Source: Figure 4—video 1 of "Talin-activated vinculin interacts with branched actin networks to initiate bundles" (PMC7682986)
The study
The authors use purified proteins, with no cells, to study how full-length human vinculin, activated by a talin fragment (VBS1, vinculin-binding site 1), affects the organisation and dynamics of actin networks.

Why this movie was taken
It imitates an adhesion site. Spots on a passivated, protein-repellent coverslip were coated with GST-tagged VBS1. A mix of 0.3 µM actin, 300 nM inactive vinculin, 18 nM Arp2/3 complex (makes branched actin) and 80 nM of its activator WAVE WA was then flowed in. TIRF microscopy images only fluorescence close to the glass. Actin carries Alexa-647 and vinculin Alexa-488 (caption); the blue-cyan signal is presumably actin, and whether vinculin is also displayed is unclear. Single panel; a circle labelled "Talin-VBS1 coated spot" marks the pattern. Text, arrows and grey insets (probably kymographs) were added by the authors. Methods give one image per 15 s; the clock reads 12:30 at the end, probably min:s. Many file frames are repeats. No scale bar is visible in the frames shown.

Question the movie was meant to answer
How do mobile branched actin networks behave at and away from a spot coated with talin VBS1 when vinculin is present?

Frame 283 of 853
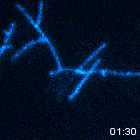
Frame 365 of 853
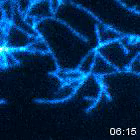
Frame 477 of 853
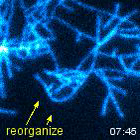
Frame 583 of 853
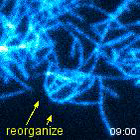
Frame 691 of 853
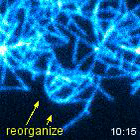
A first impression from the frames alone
Daughter filaments appear almost only on the concave, inward face of the bent filament. Seen: from 03:00 the caught filament's stubs within the spot arise on its inward side. By 08:00 to 10:30 short arms fill the loop, while its convex outer contour stays nearly smooth apart from hanging arms that land from elsewhere. Established: Arp2/3 work on bent filaments (Risca and colleagues) reported a bias toward branching on the convex face, the opposite of this pattern. Inference: daughters may be captured by VBS1-vinculin and act as spokes that pull the mother into a curve, so branching would help cause the bend. Alternatively, vinculin may favour branching over the spot, as vinculin-Arp2/3 binding has been reported, or attachment may rotate branches inward. It is one loop, and early branches formed when the curvature was slight.

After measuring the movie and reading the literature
Inward-only branches on a caught, curling actin filament
On the one actin filament seen caught by a vinculin-coated spot, all three to five visible new side branches pointed inward, but that is too few to rule out chance, and the filament bent before any branch could be seen to pull it.

Tests that would decide this cannot be run: there is one VBS1-spot movie with one loop, no vinculin-free VBS1 spot, and no severing of branches. The test that the loop follows the patch rim was run and came out against it.

A branched actin network drifts onto a round patch of talin fragment that has gathered vinculin. One filament is caught and over about six minutes curls into a loop. The first reader noticed that its branches point only inward and suggested that they pull it into the curve.

On this one filament, 3-5 of 3-5 visible births are inward; chance gives p of 0.25 to 0.06. Two of 26 traces flagged an outward peak, which I judge to be tracing error but cannot dismiss entirely. Some arms filling the loop are not its daughters: the lower spoke grows from the upper-right cluster toward the left limb, and the authors' kymographs show growth from both ends. After about 08:45 landed arms hide the outer face.

The order of events does not fit branches starting the bend. Total turn goes from 4 to 31 degrees in one image step, when the mid-filament daughter is a stub touching nothing. As it lengthens, turn falls to 17-30 degrees in five of seven images. The loop closes when the free tip, which had swung off the patch, returns over it (28% to 0% of the trace outside). I infer that adhesion makes the bend. Against a simple version, the loop lies 5-6 pixels inside the circle and ends tighter than it, and a faint mid-loop link is not excluded. Spokes may later hold the shape.

One-sided rows also occur on one mother with free vinculin and two on BSA spots, though traces found some branches on the other side. The actin-only movie shows both sides. On vinculin bundles, captured networks project outward.

The source paper draws the pattern in Figure 4D, with every red branch inside the patch; the text I read does not discuss side. Its Figure 3B shows the same branch density with and without vinculin, against vinculin promoting branches. The nearest opened paper on branch side is a review, PMC10111394, reporting a convex bias. This loop does not contradict it, because the first mid-filament branch appeared on a nearly straight mother. What is left as new is a side count on one filament.

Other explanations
1. Daughters pull the mother into a curve: about 10% as the start of the bend, about 25% as a later hold. Against the start: bend precedes any visible spoke and relaxes as the first daughter grows. For the hold: spokes meet the left limb by about frames 499-541 and the loop does not reopen.
2. The patch selectively keeps or zippers inward daughters (about 20%). For: the dense inner web over vinculin. Against: 0 clear outward births that were then lost; one-sided rows on BSA (2 mothers).
3. Vinculin favours branching over the spot (about 5%). Against: Figure 3B shows branch density near 0.4 per um with and without active vinculin; PMC11568829 found no effect of a purified vinculin linker on Arp2/3 in vitro. Caveat: neither tests surface-bound vinculin.
4. Attachment turns branch sites inward (about 10%). Untested.
5. Reversed curvature sensing (about 2%). Against: the first mid-filament stub appeared at or just after a nearly straight image.
6. Display or repeated-frame artefact (under 2%): both sides lie in the same image. Loss of outward daughters from TIRF is unlikely, since off-spot branches are readily seen.

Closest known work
PMC7682986 (source, opened in part): Figure 4D draws the same inward branches on the same filament. Left as new: only the side count (3-5 of 3-5) and the order of bend and branches.
PMC10111394 (review, opened): states that Arp2/3 branching is more frequent on the convex side of bent filaments, citing Risca and colleagues 2012 (PMC3286980, attempted, not available). Same: side of branching on curved filaments. Differs: here daughters are concave, few, and the mother was almost straight when the first mid-filament one appeared.
PMC11568829 (opened): vinculin-Arp2/3 interaction inhibits actin assembly in cells; purified linker has no effect in vitro. Differs: no spot, no branch side.
Other hits read only as titles and openings.

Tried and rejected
My first reading, that the filament follows the patch rim, failed: the closed loop sits 5-6 px inside the drawn circle, and the fitted radius matches only in frames 305-323. Vinculin's own radial profile falls to about half near 18 px (the 20 px bin contains the drawn circle), so the loop is inside that too. Local curvature at the daughter's base was unstable between frames and dropped. Peaks at arc 6-10 px after frame 349 are contaminated by the crossing. Turn of the comb mother without a spot was unstable (-41 to +25 deg), so concave side is not claimed there. By frames 731-763 that mother also has 2 left peaks; BSA frame 121 shows 1 peak on the other side by trace. Both weaken the one-sided claim for those mothers.

